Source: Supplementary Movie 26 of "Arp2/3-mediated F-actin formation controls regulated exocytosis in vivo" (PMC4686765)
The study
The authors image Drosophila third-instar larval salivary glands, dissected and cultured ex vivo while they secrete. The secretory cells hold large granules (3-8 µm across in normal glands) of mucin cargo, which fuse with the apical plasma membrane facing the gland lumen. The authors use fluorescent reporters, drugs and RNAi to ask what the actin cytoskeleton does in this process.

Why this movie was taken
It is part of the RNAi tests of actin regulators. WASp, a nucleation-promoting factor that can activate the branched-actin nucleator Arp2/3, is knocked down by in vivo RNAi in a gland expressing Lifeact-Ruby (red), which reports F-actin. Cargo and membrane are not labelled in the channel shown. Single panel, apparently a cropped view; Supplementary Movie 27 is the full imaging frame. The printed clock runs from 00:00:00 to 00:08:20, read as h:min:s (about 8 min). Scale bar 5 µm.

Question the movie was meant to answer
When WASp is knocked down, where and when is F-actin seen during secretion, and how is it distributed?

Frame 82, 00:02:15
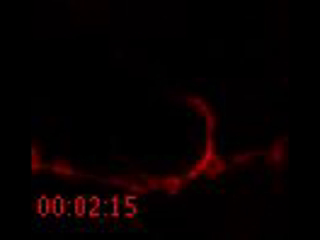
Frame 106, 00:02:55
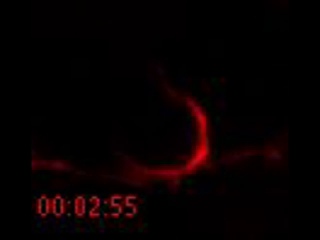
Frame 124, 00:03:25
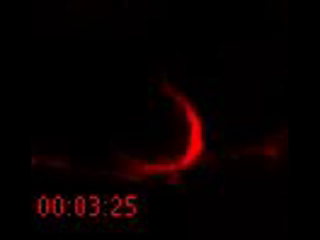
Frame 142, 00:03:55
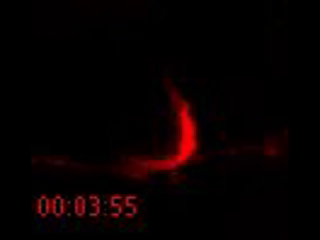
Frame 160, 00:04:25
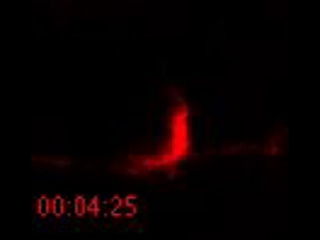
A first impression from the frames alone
The flank converges on a nearly fixed cortical site and the leg there brightens once it arrives. Seen: at 00:02:15 the flank lies almost 5 µm to one side of the stub. The gap closes steadily to nearly zero by about 00:05:00-00:05:15, while the stub moves only about as much as the cortical landmark beyond the flank. After that, flank and leg move together, and the leg brightens from about 00:05:15-00:05:25. This refines the notes, which describe the stub as moving with the flank: that holds only late. Inference: the stub may be the pore or an anchor toward which the coated membrane is hauled, with actin-rich membrane then gathering at or passing into the neck. A fixed junction or fold met by chance is the alternative.

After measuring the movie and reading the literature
Shrinking actin cup passes an existing surface fold
In one WASp-depleted fly salivary gland, the actin-coated side of a large cup sweeps to a small spike on the cell surface and seems to stop there, but the wider view of the same event shows a signal at that spot beforehand and long afterwards, and the actin mass slides past it, so the spike looks more like a fold met by chance than an anchor.

What cannot be tested comes first: this single event has no membrane marker, lumen dye or laser cut, so whether the leg is an open pore is unknown.

A large granule in a WASp-depleted gland acquires an actin coat mainly on one side. The first reader saw this flank close on a small lumen-pointing leg and proposed that the leg is a pore or anchor.

The closing is real (1 of 1). The flank centre is 5.1 µm from the leg at 02:00 and 0.24 µm at 05:00, moving at 1.6 µm/min while the leg barely moves and keeps its distance from a cortical landmark. Tissue drift is small.

The flank does not stay there. Its centre crosses at 05:10 and is 1.9 µm beyond by 08:00. Leg brightening starts around 04:00-04:20, not 05:15, and the knot was brighter still at the beginning of the crop.

The full-frame Movie 27 contains the same event, rotated 180°, from about 1070 s (correlation 0.89). There a seeded tracker follows the leg on one slowly drifting line from about 200 s before the crop to 1690 s on the crop's clock, about 20 min after it ends, while the bright body slides 6-7 µm past by 1000 s. In the crop the knot precedes the cup. A pore made by this granule should not come first, and an anchor should hold the body.

Three measurements count against a pure chance encounter. The leg is weakly detected in the full frame just before arrival (33% of frames at 0-90 s, 78% at 90-200 s). Its signal is higher from 200 s onward than before, and remains higher after the body moves on. Continuity also depends partly on a tracker that looks near its last position. Some actin may therefore be left on the fold.

The best reading, about 0.8, is a persistent cortical fold that the contracting coat crosses. The passage and persistence are seen; fold identity, chance and any link to earlier secretion are inferred. Nothing is claimed for WASp knockdown in general. None of three other coats viewed closely, one Arp3 RNAi cup and two control coats, met such a leg.

The source paper reports uneven actin and shows early stills of this event in Supplementary Fig. 6e, without the stub. Supplementary Fig. 7 shows the knockdown is partial. The nearest other opened paper, on fusion pore dynamics, concerns ordinary pores. As a finding about anchoring this should be dropped.

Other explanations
1. Fusion pore/neck of this granule, or an anchor that hauls the membrane (0.08). For: gap reaches zero; leg brightens and stays brighter. Against: knot seen before the cup; leg outlasts the body by over 10 min; body slides 6-7 µm past.
2. Part of the body's actin or membrane is deposited at a pre-existing fold as it passes (compatible with the main reading; not separated from it). For: lasting rise in leg signal. Against: the rise is already present at 200-300 s, near or before arrival, and blur cannot be excluded.
3. Cell-cell junction (0.07). For: fixed and long-lived. Against: the visible lateral membrane joins the cortex near column 190, roughly 25 µm away; a tangential junction is not excluded.
4. Glare or compression (0.05). Against: present without the body above it after 1300 s, and above offset control boxes during the crop (leg 29-67 from 04:00, controls 6-28 and 0.5-9). It may add to the late crop brightening.
5. Stage drift or splicing: excluded by the landmark and tissue drift.

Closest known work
PMC4686765 (opened; source): nearest. Same event and uneven actin; lacks the stub, the gap and the passage beyond it.
PMC10501449 (opened, passages): same gland, Lifeact-Ruby; fusion pores expand, stabilise and constrict, and Arp3 knockdown or CK666 increases full collapse. Concerns pores, not a long-lived cortical leg.
PMC10038153 (opened, passages): same gland; actin and Swip-1 on fused granules, cleared at the fusion point. No comparable stub in passages read.
PMC4359923 (abstract in search only): actin coat contraction on lamellar bodies.
Left as new: only the description, in one event, that the contracting body passes a persistent cortical feature.

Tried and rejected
'Not real' applies to the claim of a fixed end point or anchor; the temporary closing of the gap is real. Single-frame matching to Movie 27 was uninformative. Checks used a wrong clock for Movie 27 (its times are double those printed); corrected in a check. A wide rotated search gave no output, so a check refined a place first found by eye. A rate calculation failed and was fixed. The crop stub track is noisy at 200-220 s and its vertical value is capped before 100 s. In the unseeded full-frame analysis the strongest lumen-side column jumps to edge structures at 0-90 s and after 1200 s, so it was replaced by the seeded tracker. That tracker can favour continuity because it searches near the last position, and its 'body' after about 1050 s is another granule. At 200 s it places the body 0.5 px from the leg, closer than the crop gap of about 2.5-3 µm, so arrival time is taken from the crop.

